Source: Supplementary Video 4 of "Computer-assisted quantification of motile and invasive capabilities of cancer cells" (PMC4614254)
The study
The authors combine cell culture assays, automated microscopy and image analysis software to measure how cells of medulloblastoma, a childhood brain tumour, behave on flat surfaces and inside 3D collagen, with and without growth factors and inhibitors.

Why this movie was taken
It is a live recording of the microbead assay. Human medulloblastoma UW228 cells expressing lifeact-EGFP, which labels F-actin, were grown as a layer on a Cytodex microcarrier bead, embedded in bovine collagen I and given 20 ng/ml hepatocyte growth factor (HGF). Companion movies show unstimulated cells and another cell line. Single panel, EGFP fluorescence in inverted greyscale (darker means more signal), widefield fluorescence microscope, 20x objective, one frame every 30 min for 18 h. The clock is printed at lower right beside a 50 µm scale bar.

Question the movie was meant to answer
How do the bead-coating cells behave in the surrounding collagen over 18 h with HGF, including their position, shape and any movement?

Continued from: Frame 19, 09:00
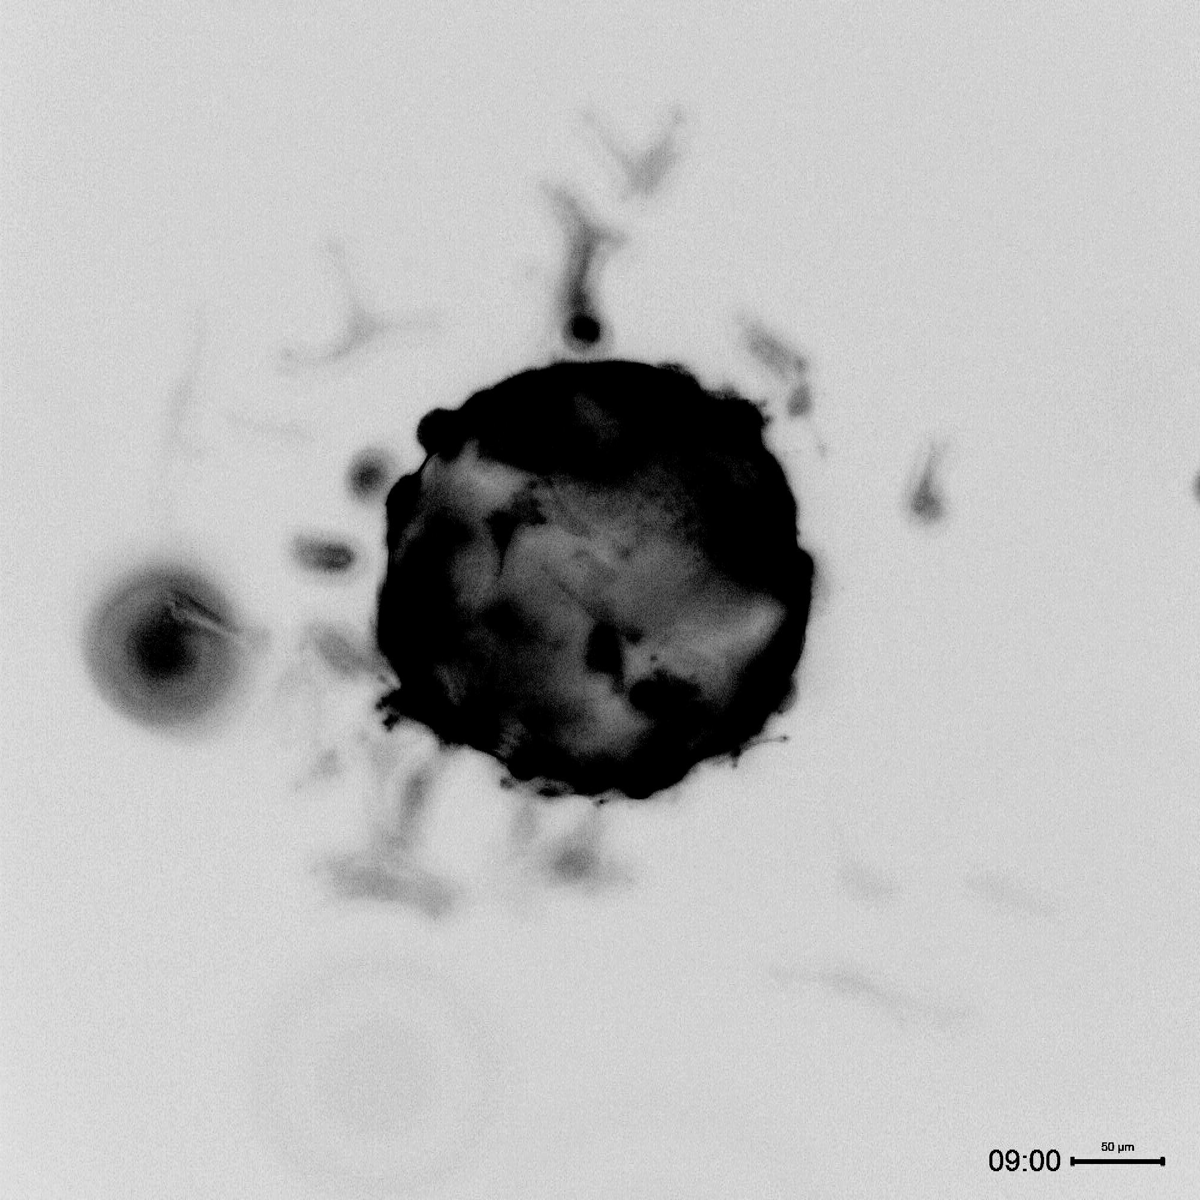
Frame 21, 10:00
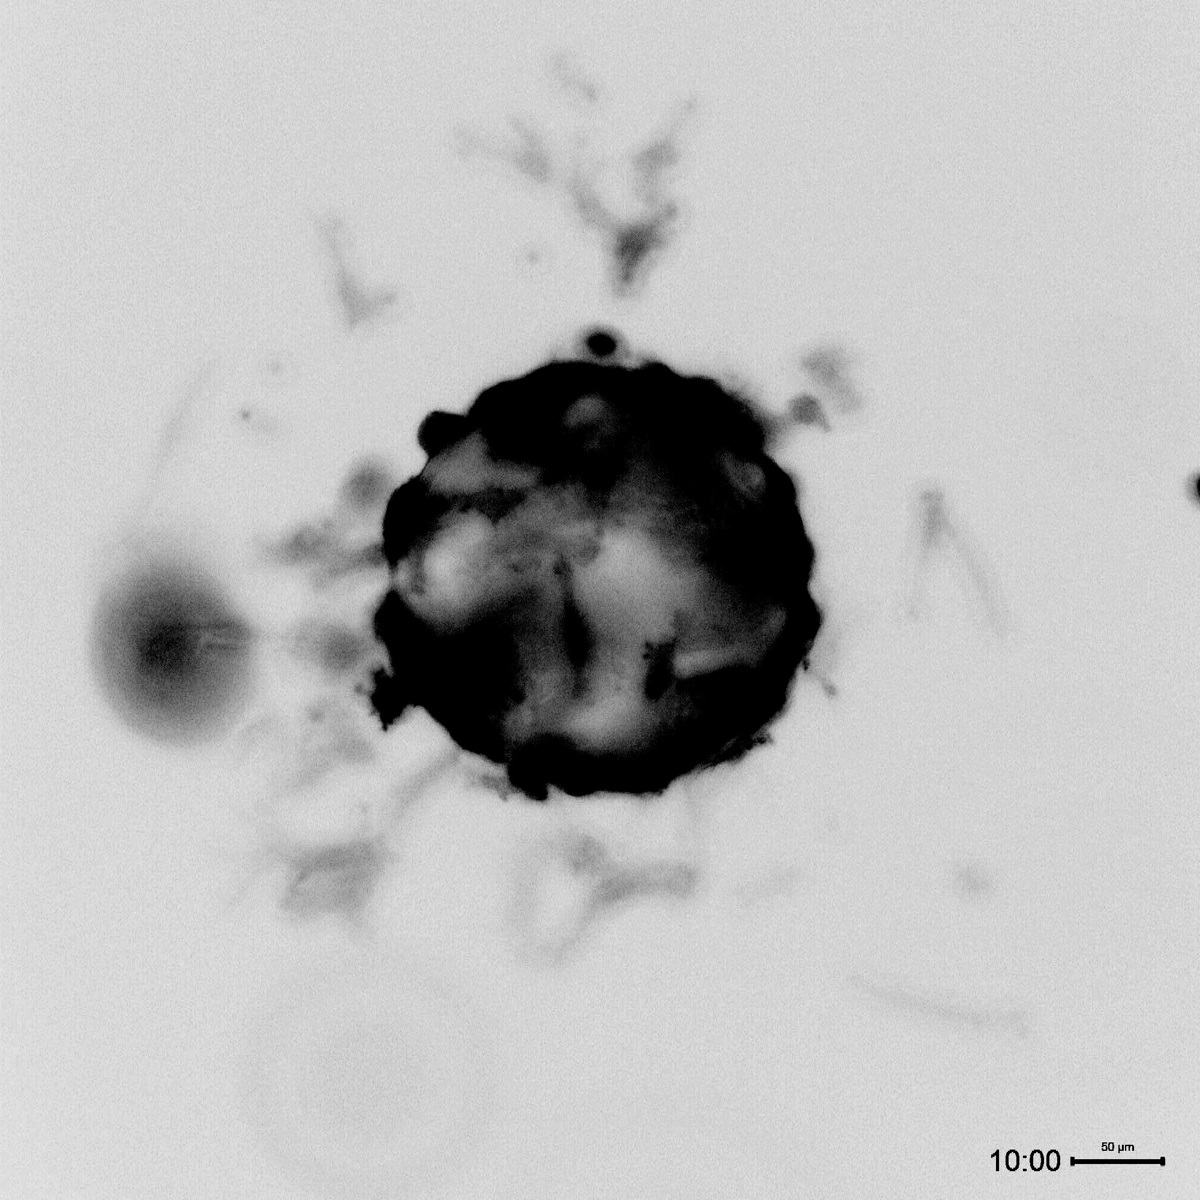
The UW228 cells that have left the bead are now reorienting in the collagen as much as advancing. At the top, the spindle separates from the dense round mass by 09:30, contracts, then branches outward by 10:00, while the mass stays beside the coat. The two are therefore probably different cells, a spindle that has left and a rounded neighbour that has not, although a shed fragment is possible.

The right-hand cell reverses its protrusions. Its forward process is gone by 09:30 and two new ones extend the opposite way, one reaching about 75 µm by 10:00, yet its body barely moves. Probably its old adhesions released and Rac-driven actin assembly shifted to the other end, with too little traction so far to pull the body along.

Off the left rim, one compact body becomes irregular and extends again, so rounding can be a temporary pause. On the bead face, a cell narrows into a spindle and pale gaps open to nearly a fifth of the area, having covered about a twentieth at 09:00. This fits cells leaving or drawing together, although focus may contribute.

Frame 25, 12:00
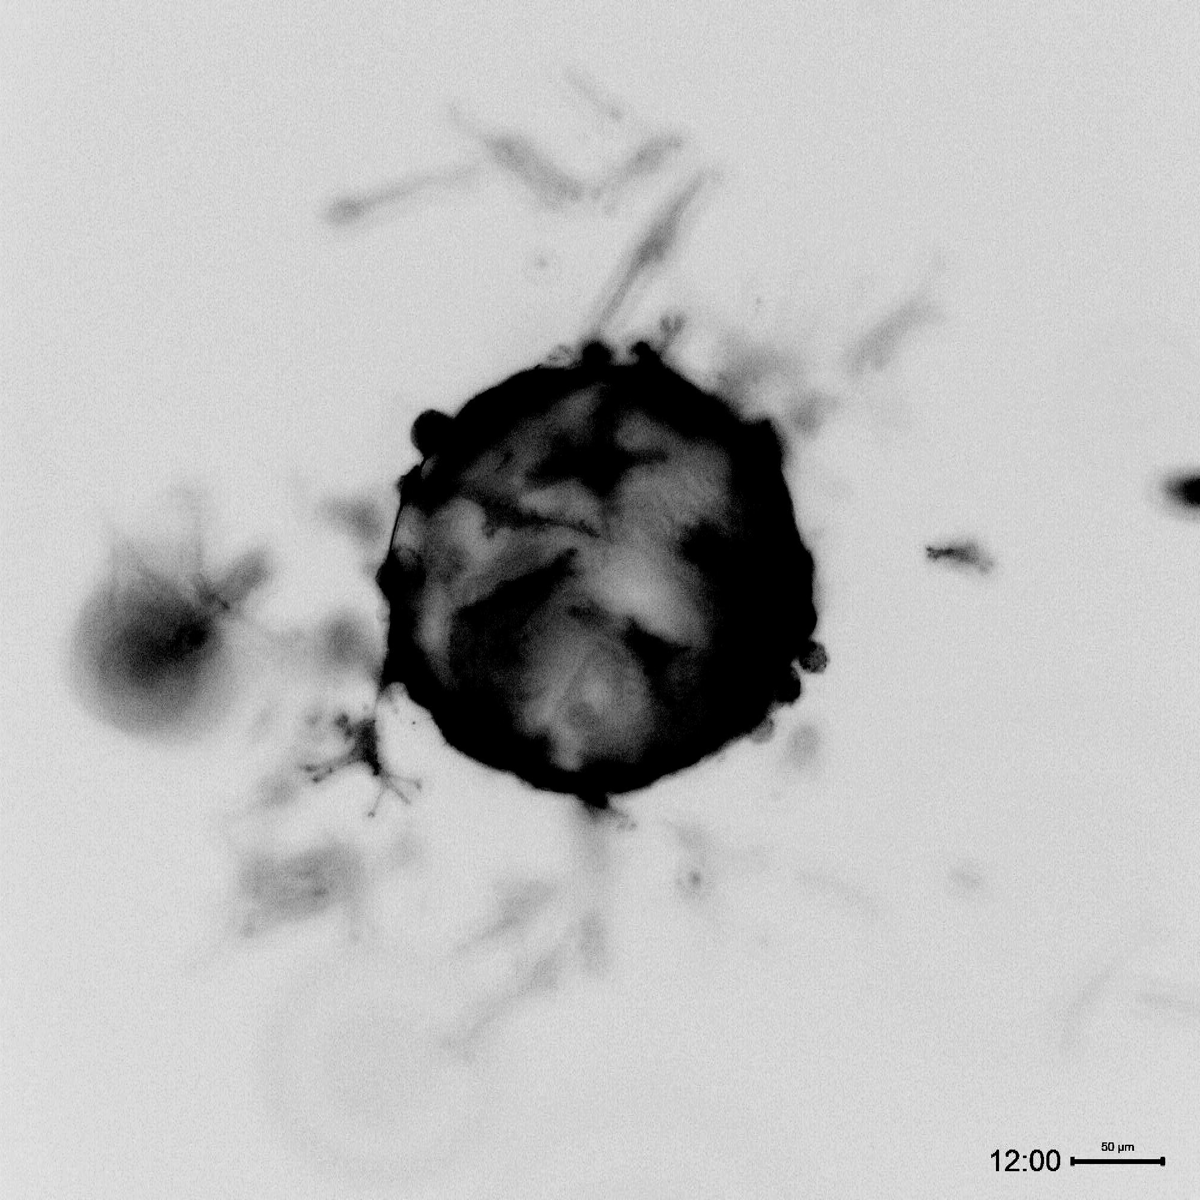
The UW228 cells are now dispersing through the gel while more leave the coat, and a sharply focused cell at the lower left shows the launch. From 10:30 it pushes blunt, antler-like branches into the collagen; by 12:00 its body stands off the bead, its front split into fine, tipped processes and its rear held by a thin strand. Probably several fibre contacts share the pull before the rear lets go.

Cells already outside differ in efficiency. A faint lower-right spindle travels roughly 100 µm in two hours. At the upper right, a blurred cell, probably the star-shaped one that left near the top, elongates and moves about 40 µm outward, while the rounded former spindle beneath it sinks back to the rim. The right-hand cell merges its prongs into a 105 µm spindle, then contracts to about 40 µm by 11:30 with little net advance, suggesting its adhesions slipped rather than converting tension into travel.

The round mass at the top settles back onto the coat. The spindle stays out but reaches a rear process back to it from 10:30, stretching to about 100 µm by 12:00, so a departed cell can touch the coat again. Gaps on the bead face shift and reshape without widening overall, showing that the remaining cells keep redistributing.

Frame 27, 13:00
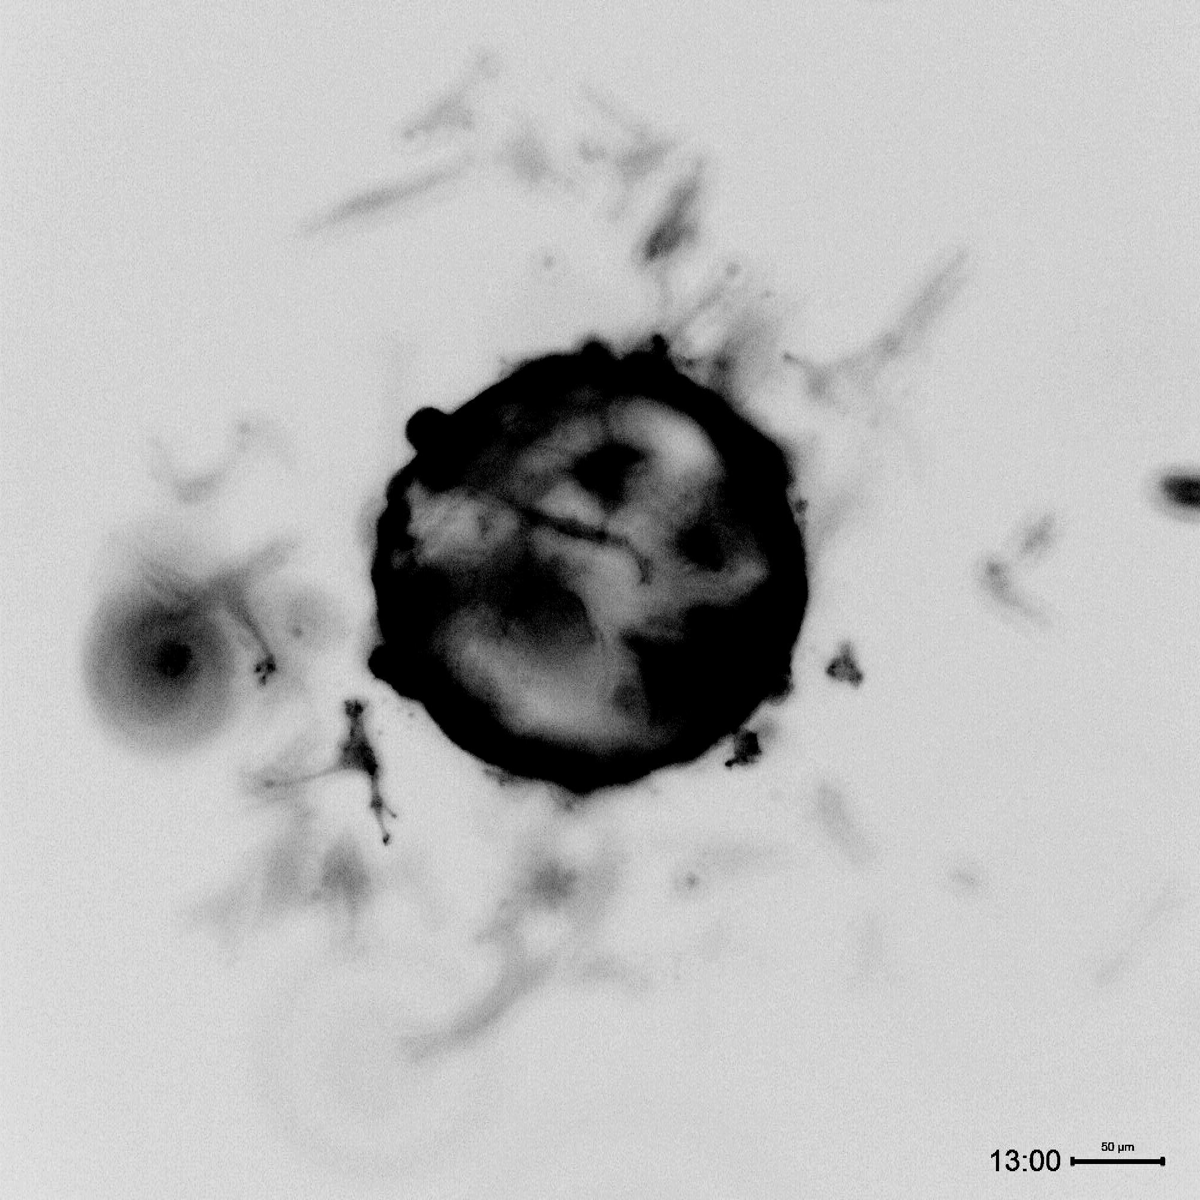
The UW228 cells keep dispersing, and several now convert release into travel or freedom from the coat. The antler-like cell at the lower left loses its thin strand to the bead by 12:30, then redraws itself into an upright, forked spindle with a long side process. Its body scarcely moves, so letting go and advancing are separate steps, probably because adhesions turn over faster than traction builds.

The top spindle draws in its rear and shortens while its body stays out in the gel. The right-hand cell, which slipped earlier, shifts about 20 µm outward and bends into a V beside a second small body, which may be a detached-looking arm or a neighbour drifting into focus. On the lower-right rim, a rounded cell sprouts a bulb-tipped process, separates by 12:30 and rounds again, while a neighbour loosens beside it.

A stalk beneath the bead is gone by 13:00, perhaps a detached cell, though blurred neighbours overlap. On the bead face, the slender cell lengthens across a sparse area, so crawling on the coat continues alongside invasion.

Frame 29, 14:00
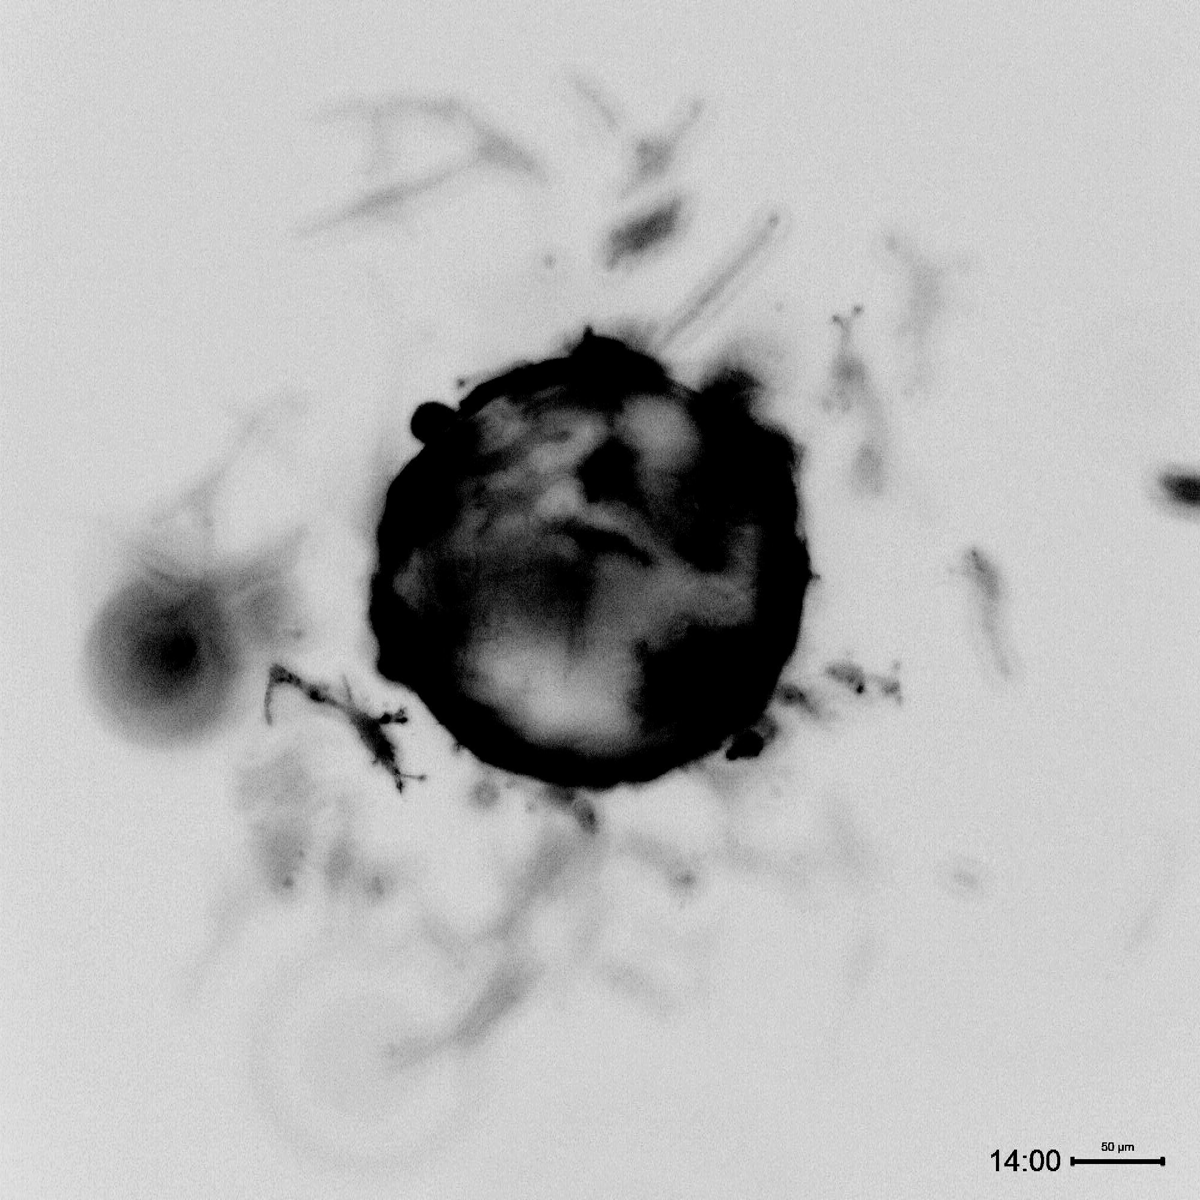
The UW228 cells outside the bead are cycling quickly through extension, branching and retraction, so most show more reshaping than travel. The rounded cell off the lower-right rim throws out a thin, bulb-tipped process about 50 µm long by 13:30, then loses it and shows only a short outward fork by 14:00. That suggests a probe that failed to anchor firmly. The lower-left cell sprouts many short branches with little body displacement. Meanwhile a smaller branched cell approaches from the side of the blurred sphere, separate at 13:30, and by 14:00 the two meet end to end, giving a long, angled form: cells scattered in the gel can make contact again.

At the top, a straight process lengthens from roughly 50 to nearly 90 µm into the gel; it is either a leading protrusion or a slender cell on its way out, probably guided along collagen, while the nearby spindle branches and contracts into a short, thick body. The right-hand cell replaces its V shape with one spindle, again with little net advance, and the small body that lay beside it at 13:30 is no longer visible.

Meanwhile, a rounded bulge at the bottom rim begins to elongate outward, so the coat may still be supplying invaders. The slender cell on the bead face shortens again.

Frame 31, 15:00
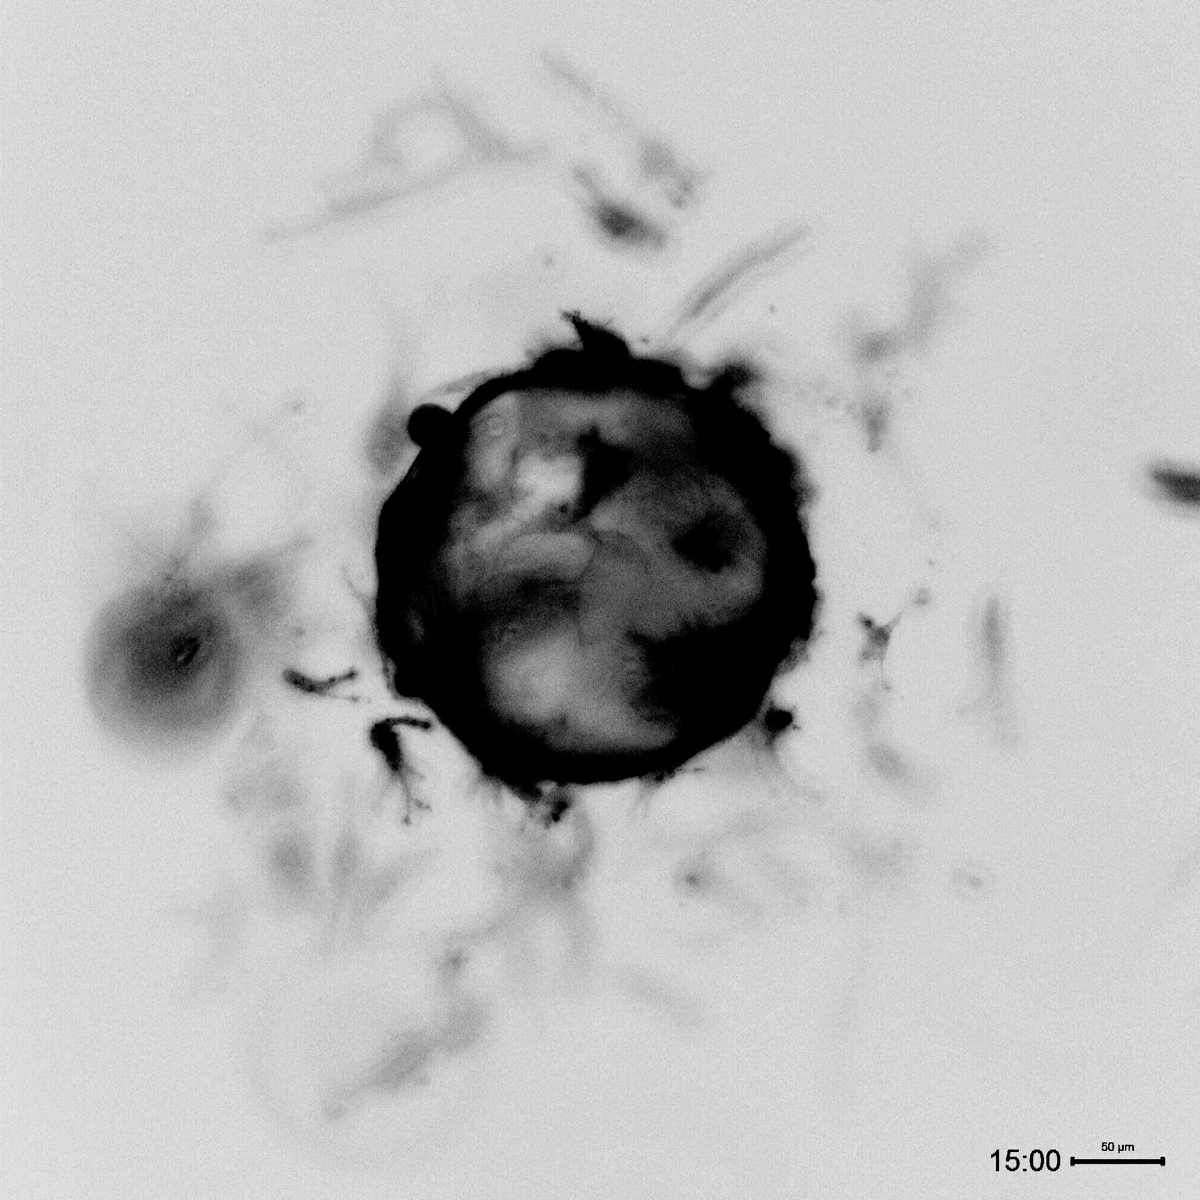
The UW228 coat is launching a fresh round of protrusions while cells already in the collagen diverge between travelling and turning in place. At the top of the bead, a small point becomes a thin, tipped filament by 14:30 and a broad, pointed outgrowth about 20 µm tall by 15:00, as if a first probe held long enough for more actin, or part of the cell body, to follow. On the lower-right rim, a cell rounds, then fans fine processes into the gel. The bulge at the bottom elongates but pulls back into a ragged clump.

Beneath the bead, a blurred spindle advances roughly 40 µm outward. The right-hand cell finally travels, shifting about 30 µm, but mainly around the bead. The upper spindle swaps its axis with little displacement. At the lower left, the two cells that had met part again, each keeping its own prongs, so the contact was brief.

The straight process at the top now fades before reaching the rim, which makes a whole slender cell more likely than a protrusion from the coat. On the bead face, dense patches thin, suggesting spreading or departure, or focus change.

